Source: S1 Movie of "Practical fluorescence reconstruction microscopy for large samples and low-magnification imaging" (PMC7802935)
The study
The authors train a neural network (U-Net) on paired transmitted-light and fluorescence images of cultured cells, so that it can predict a fluorescence image from transmitted light alone. They test how useful the predictions are for everyday cell biology analyses at low magnification.

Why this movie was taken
It applies a trained network to an existing 24 h recording of a large epithelial tissue of MDCK cells (dog kidney epithelium; wild type according to the related figure), with no drug treatment mentioned. Left: phase contrast, 5x, montaged. Centre: nuclei predicted by the network from each phase frame, in grey; this is not a real fluorescence signal. The training data used a Hoechst-type nuclear dye. Right: overlay, predicted nuclei in red on phase contrast. The printed clock runs from 00:00 to 24:00; 73 frames fit the caption's 20 min per frame, although the main text says 10 min. Each panel is about 3.1 mm wide; scale bar 500 µm.

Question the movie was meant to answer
What do the tissue and its cells do over 24 h, and how do the predicted nuclei compare with the cells seen in phase contrast?

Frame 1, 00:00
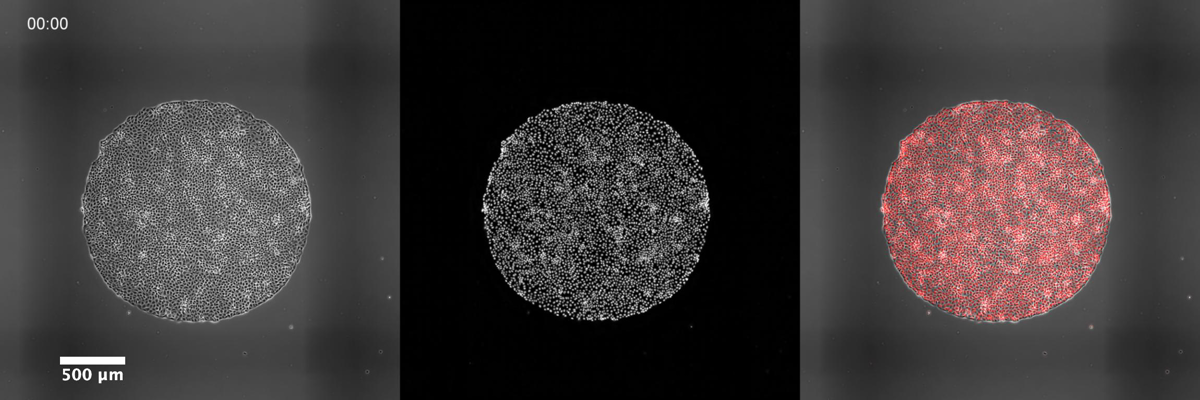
The MDCK cells form a single confluent epithelial island, about 1.75 mm across, surrounded by bare substrate on every side. In such sheets, E-cadherin junctions coupled to actomyosin hold neighbours together and carry force between them, while integrin adhesions grip the substrate. A free edge normally releases cells from confinement: rim cells extend lamellipodia and crawl outward, pulling followers behind them, while division adds cells and crowding restrains both movement and proliferation. The recording follows how this island uses its open space over 24 h, and tests whether a network can place nuclei in it from phase contrast alone.

At this moment the tissue is compact and has barely begun to spread. Its outline is almost a perfect circle, with only slight bumps and no multicellular fingers, so the cells were probably confined by a circular stencil removed shortly before. Small, closely packed cells fill the disc right up to the rim. Scattered phase-bright patches may be locally crowded, taller or rounded cells; single mitoses cannot be resolved here.

The predicted nuclei fill the island and stop at its edge, matching the cellular texture, apart from faint signal on a debris-like particle outside. They are inferred from phase, so their brightness does not measure DNA content.

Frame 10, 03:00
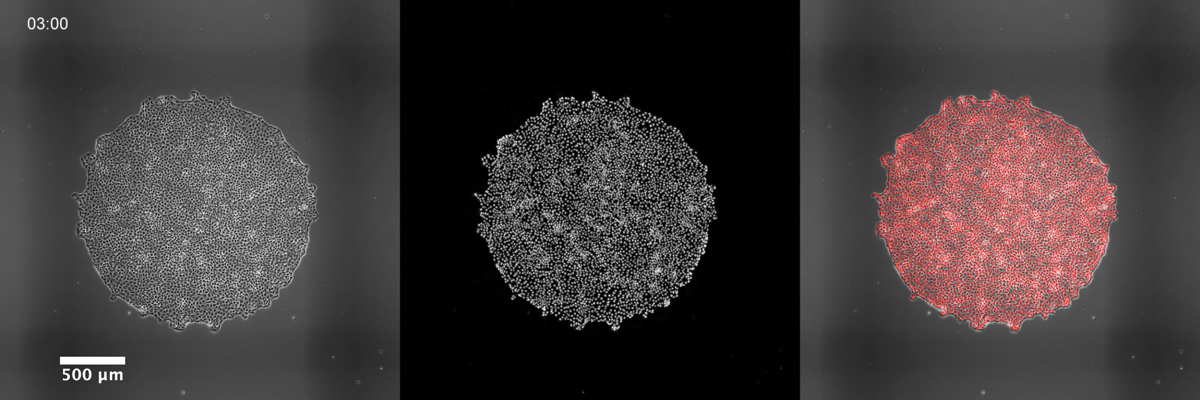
The rim cells have switched from a resting edge to outward migration, and they are doing so in small groups rather than as an even front. Slight bumps appear within the first hour, and by 03:00 they have grown into scallops, clearest at the top, left and bottom, while about half the rim has moved less than 20 µm; the lower-left arc and parts of the right flank stay comparatively smooth. Most tips have advanced roughly 50-75 µm, and an upper-left bump close to 100 µm. Predicted nuclei extend into the bumps, so cell bodies have moved out, not just lamellipodia.

Probably, cells with stronger Rac-driven protrusion pull their junction-linked neighbours, while contractile actin along the edge restrains the gaps; in other MDCK sheets such bumps can mature into leader-led fingers. The lag fits cells needing time to build protrusions and adhesions.

Inside, the sheet stays confluent but the phase-bright patches have softened while cell-scale contrast holds steady, so crowded cells have probably flattened or rearranged rather than gone out of focus. The area has grown only about 5%, and predicted nuclei are no more widely spaced than at the start, so this small gain does not separate spreading from division.

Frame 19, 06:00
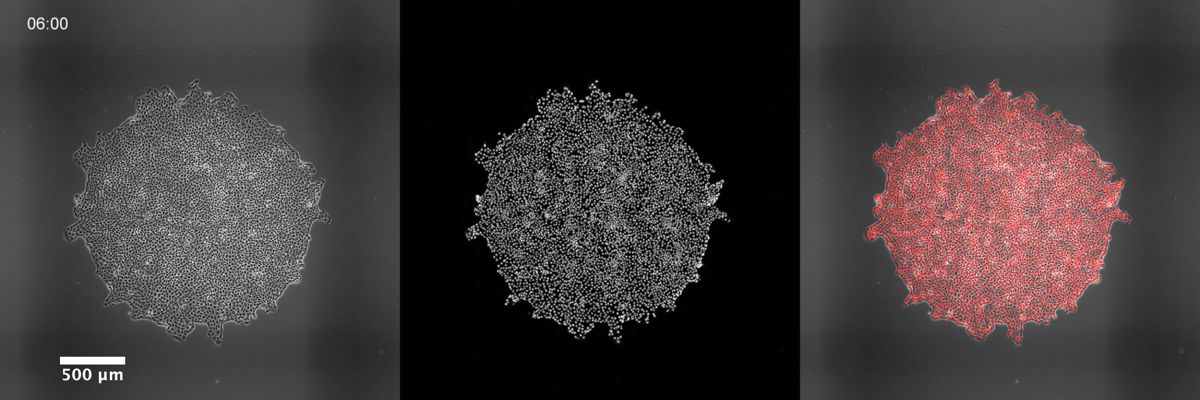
The strongest scallops have become true multicellular fingers, so the rim cells' early unevenness is being amplified rather than smoothed out. The most prominent fingers, at the left, right, top and bottom of the island, grow mainly from bumps already present at 03:00. Their tips gain roughly 75-95 µm in three hours, about 30 µm/h and faster than most did before, while over 40% of the rim advances less than 20 µm and some hollows do not move at all. The smoother lower-left arc now carries small bumps too.

Probably, leader cells at the tips pull followers through cadherin junctions, while contractile actin along the concave gaps holds those stretches back; neither is labelled here. Predicted nuclei continue to the finger tips, and no finger visibly breaks away, so the cells advance as connected columns.

Behind the rim the sheet stays confluent and densely packed, with no holes, and cells drift outward mainly within about 200 µm of the edge, so the motile response is still mostly there. Phase-bright patches persist but shift, fitting local rearrangement or changes in cell height. Division remains unresolved.

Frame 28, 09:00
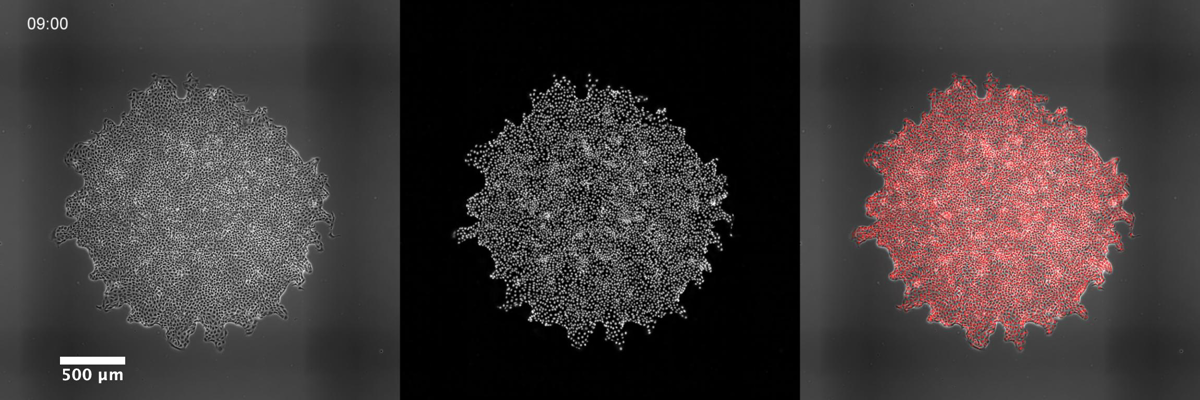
The island has moved from a few isolated fingers to a rim fingered almost all the way round, because newer outgrowths are catching up while older ones advance unequally. The left finger gains roughly 95 µm, keeping its pace of about 30 µm/h. The top and bottom fingers gain about 50-80 µm. The right finger makes little headway and bends along the edge, and by 09:00 its tip cell is stretched away from its followers on a thin neck, so the leader is outrunning its junctions instead of pulling the finger.

At the top, cells on both sides of a shallow notch push outward while its base hardly moves, leaving a deep, smooth-walled cleft. That supports local restraint of the gaps, probably by contractile actin, though cells drawn sideways into neighbouring fingers could do the same.

The upper-left bump has broadened into a lobe with more widely spaced cells, which are probably spreading under tension from the rim. Cells within about 200 µm of the edge now drift outward at about 9 µm/h, while those deeper move out at only 3-4 µm/h and remain dense and confluent; shifting bright patches there do not establish division or a density change.

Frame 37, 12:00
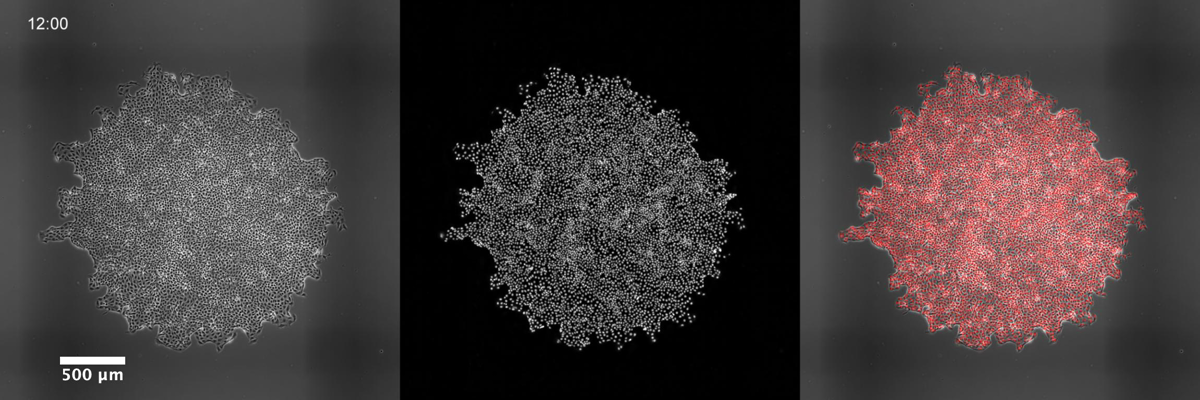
The rim now behaves differently from place to place: the cells extend some fingers while filling the gaps between others, so early fingering no longer simply amplifies. The left finger gains roughly 90 µm, still about 30 µm/h, and the upper-left lobe narrows into a projection.

The right finger, which had stalled and bent, gains about 85 µm, and its leader changes fate first. By 09:20 the stretched tip cell has rounded up, phase-bright, just off the finger; by 09:40 a rounded cell is back at the tip, and by 11:20 two spread, elongated cells lie there. The leader has therefore probably rejoined and divided, and leading cells can be remade at the rim.

At the bottom, finger tips barely advance while the cells between them move out, leaving shallower notches. The top cleft also narrows as its flanks converge. Stalled leaders may have lost traction or polarity, letting followers catch up.

Below the left finger, a smooth concave edge hardly moves, consistent with a contractile actin cable, so gaps are not equally restrained. Predicted nuclei enter the filled notches, confirming that cell bodies have moved in. The outward response has also spread inward: cells between the rim and the centre now move out at about 9 µm/h, while the central cells barely share it.

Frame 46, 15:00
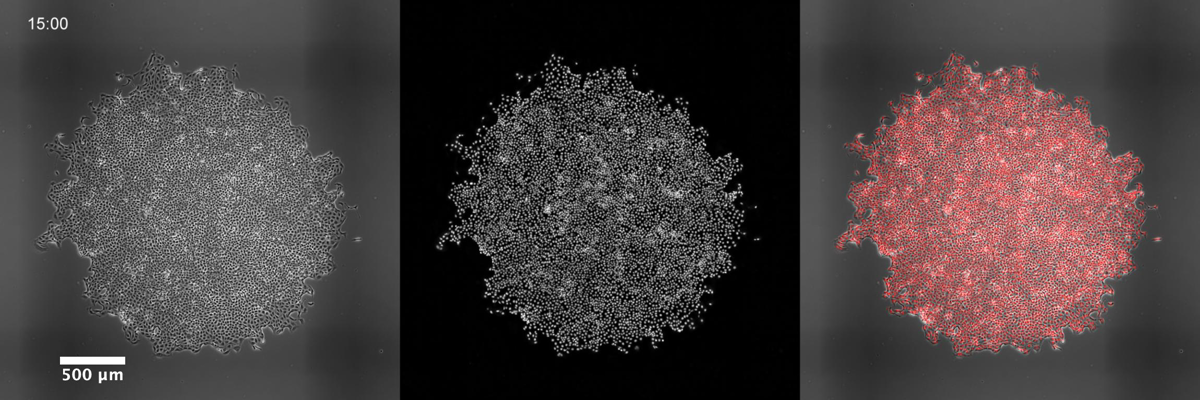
The rim has changed its leading sites: the left finger, the most persistent outgrowth, finally stalls while the flanks beside it catch up. Its tip gains only about 40 µm net, nearly all of it by 13:00, then bends toward the concave gap below as its base broadens and a neighbouring gap is pinched off into a small hole. Its leader cells have probably lost outward polarity or traction, as the right finger's did earlier. That right finger is now stalled again and partly absorbed by advancing neighbours, while the top finger and upper-right lobe push out roughly 70-110 µm. Leadership therefore seems transient.

At the right finger the elongated tip cells stretch away, and at least one bent, phase-bright cell or pair is free of the sheet by about 14:00; at 15:00 it lies rounded just beyond the edge with two predicted nuclei. These are cells that broke their junctions and left, not debris. Small separate cells also lie off the upper-left rim, some still joined to it by fine threads.

Deep in the sheet, two compact clusters of bright prediction appear by 12:40 and barely move; one fades after about 14:00, the other persists. Both brighten in phase contrast too, so they probably mark local crowding or piled-up, rounded cells. Central cells drift outward at only about 3 µm/h.

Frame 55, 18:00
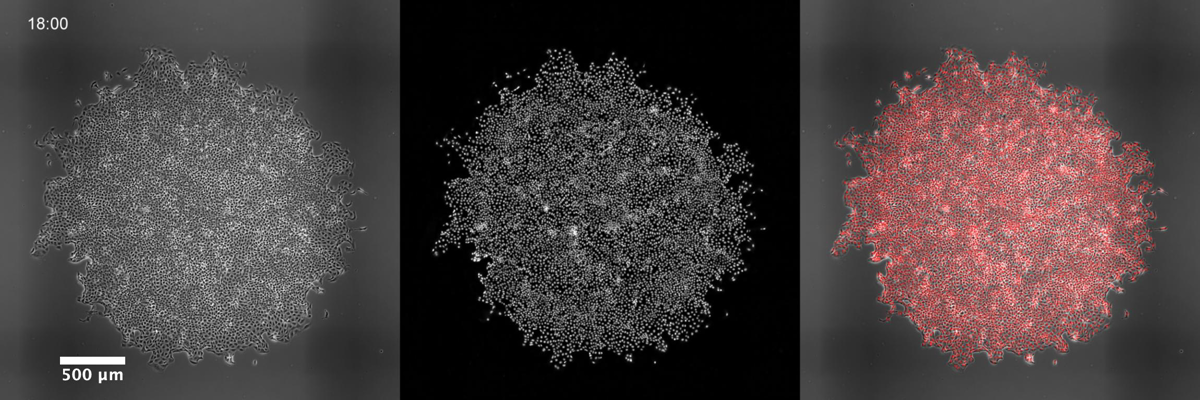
The rim cells now broaden the island without any one finger dominating, although the edge is no smoother: the mean front moves out about 60 µm, as in the previous three hours, and the height difference between tips and gaps stays the same. So fingers have stopped growing relative to the sheet. The left finger stays nearly stalled, gaining about 40 µm as its base thickens. The second lobe at the top advances roughly 100 µm and comes close to level with its neighbour. Along the right edge, neighbouring outgrowths lean together and narrow some bays. Other bays keep smooth concave margins, so cells there are probably still restrained by actin cables, although weak traction is also possible; the one below the left finger has just begun to move.

More separate cells lie off the rim. At the right, a detached cell or pair regains contact between about 15:20 and 16:20, while another elongated cell at 18:00 trails a thin thread to the rim, so cell departure is an active, partly reversible stretching of junctions. On the upper-left lobe, a phase-bright rounded cell gives way to a side-by-side pair by 16:40, probably a division.

The sheet is now roughly 2.5 mm across at its widest. Its area is about 70% above the start and the predicted nuclei have risen by about 65%, so division has probably supplied most of the added cover. One deep cluster persists, and a brighter one appears nearby by 18:00, suggesting local crowding comes and goes.

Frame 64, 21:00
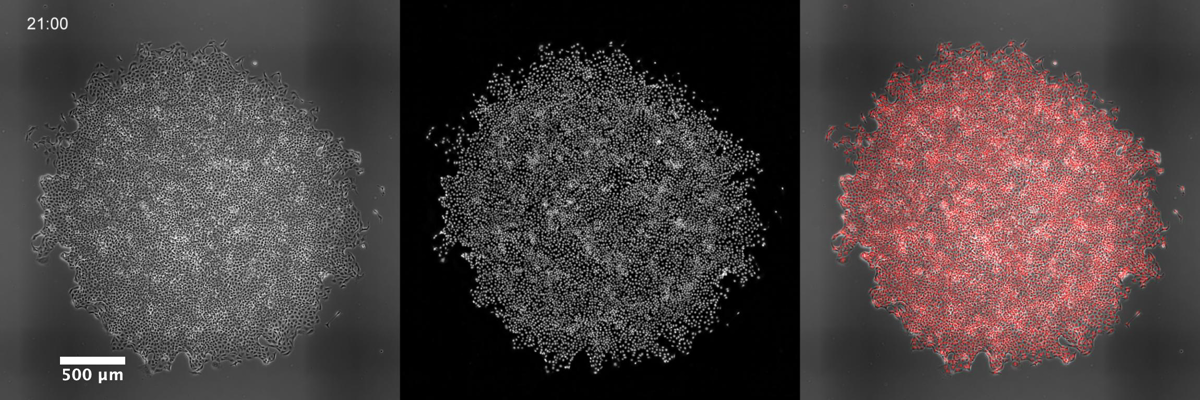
The rim is evening out, with cells in the recesses catching up and overtaking stalled leaders, and the height difference between tips and gaps falls for the first time. The left finger, once the furthest outgrowth, gains nothing and merges into a ragged, broad edge. The top advances roughly 40 µm and the bottom about 60 µm, while a loose stream of elongated cells lengthens at the upper left. The two left-hand bays, above and below the old finger, now advance roughly 90-105 µm at their bases; the lower one had been held nearly still for most of the movie. Its restraint has therefore been released, perhaps because an edge cable yielded or crowded cells behind it pushed. A smooth bay at the bottom hardly moves while its flanks advance, so local restraint continues there. At the upper right, converging lobes close around a bay and leave only a small hole.

Along the upper-left rim, separate spindle-shaped cells are overtaken or rejoined by the sheet from about 18:40, and isolated cells below the bottom rim reach it by about 21:00; departure is probably reversible through new cadherin contacts. At the right, outlying cells change shape, extend processes and are at times tethered to the rim, so they are living cells, not drifting dead ones.

Deep inside, the brightest cluster fades over about an hour, while another stays almost in place for the full three hours. Crowding is therefore unevenly relieved, and the interior remains confluent.

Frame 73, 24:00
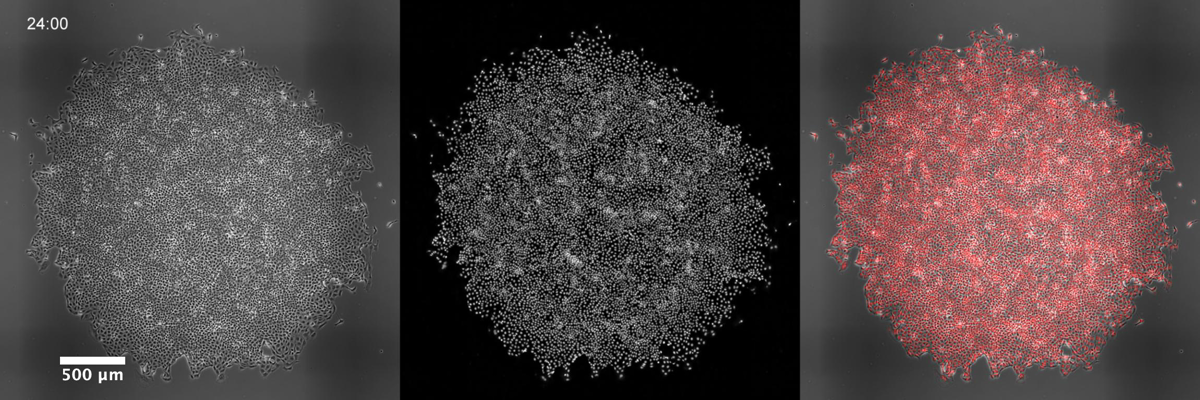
By the end the MDCK sheet is expanding on nearly all sides, as followers fill many recesses and new groups take the lead. The top now carries a projection about 120 µm further out, while much of the left and right rim gains roughly 50-90 µm. At the right, cells close over ragged bays and seal most of the gaps, probably by forming new cadherin contacts. A deep smooth bay at the bottom moves only about 30 µm while its flanks advance twice as far, so restraint remains local; the long-held bay below the left finger continues to move out, by about 90 µm, as it narrows to a cleft.

Off the lower-right rim, a spindle-shaped cell or pair stays drawn out along a thin process until about 22:00, then shortens, and cells off the right rim stretch long processes, so these are living, detached cells. More phase-bright round bodies line the upper rim; mitosis, extrusion and death are all possible.

The island is now about 2.7 mm across and roughly 2.1 times its starting area. The predicted nuclei have also about doubled and their average spacing is nearly unchanged, although they are sparser near the rim. Spreading alone would have thinned the sheet, so division has probably supplied most of the new cells; this relies on inferred nuclei, which merge in crowded patches, so the count is approximate.

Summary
MDCK cells form a cohesive sheet whose free rim cells migrate outward while junctions, known from other work to transmit force, keep most followers attached. At 00:00 the island was a compact, nearly circular disc about 1.75 mm across, probably just released from confinement; similar MDCK discs are made with 1.7 mm stencils (PMC7498264). By 03:00 rim cells had pushed out in small groups, and by 06:00 the strongest groups were fingers advancing about 30 µm/h by the printed clock. The mean front sped up from about 8 µm/h to about 20 µm/h by 12:00-15:00 and then held, while outward drift spread from the rim toward the centre. Fingers grew relative to the sheet until about 12:00, stayed level to 18:00, then partly evened out as followers filled recesses. Leading cells changed: one right-hand leader stretched away, rounded up and probably divided (09:20-11:20), and some cells left and rejoined the sheet. By 24:00 the tissue was about 2.7 mm across, 2.1 times its starting area, and still confluent. Predicted nuclei had about doubled with nearly unchanged average spacing, so migration moved the edge while division probably supplied most of the new cells.

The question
The movie answers the tissue part clearly: the island expands by collective migration, first uneven (00:00 to 06:00), then with changing leaders and filled recesses (12:00 to 24:00). Individual cells are answered partly: at the rim, leaders, detachment, rejoining and a few probable divisions can be followed, but mitosis and death inside the dense sheet cannot. The comparison of nuclei is also partial. Predicted nuclei fill the sheet, enter fingers (06:00) and filled notches (12:00), mark single detached cells (15:00), and follow the outline to 24:00. They are separate spots where cells are spread but merge in phase-bright, crowded patches, so counts there are least reliable. Without real nuclear fluorescence in this movie, accuracy per nucleus cannot be judged. Rates would double if frames were 10 min apart; published MDCK discs, imaged every 20 min, settle near 30 µm/h (PMC7498264), which neither reading matches exactly.

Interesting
1. Leadership is transient: the left finger led until about 13:00, then stalled and merged, while the right one paused, resumed after its leader probably divided, lost tip cells and was absorbed. Leader cells may lose polarity or traction, or round up for mitosis. I am confident of the turnover, not the cause. Rac activity reporters with traction force microscopy, or ablating tip cells, would test it.

2. Some smooth concave bays barely move while their flanks advance, and such restraint can end: the bay below the left finger stayed put for about 15 h, then moved about 200 µm between 18:00 and 24:00, while one at the bottom stayed nearly fixed. A contractile actin cable may restrain them; weak adhesion is an alternative. Confidence in the cable is moderate. Live actin and myosin imaging with laser cutting would test it: release should make the edge recoil and then advance.

3. Cells leave the rim by stretching on thin threads, and some return: off the right finger (gone by about 14:00, back by about 16:20), at the upper left (from about 18:40) and at the bottom (by 21:00). Confidence is good that several are living cells and low for round bodies, which may be dividing or dying. Higher-magnification imaging with labelled E-cadherin, a true nuclear marker and a death dye would separate these.

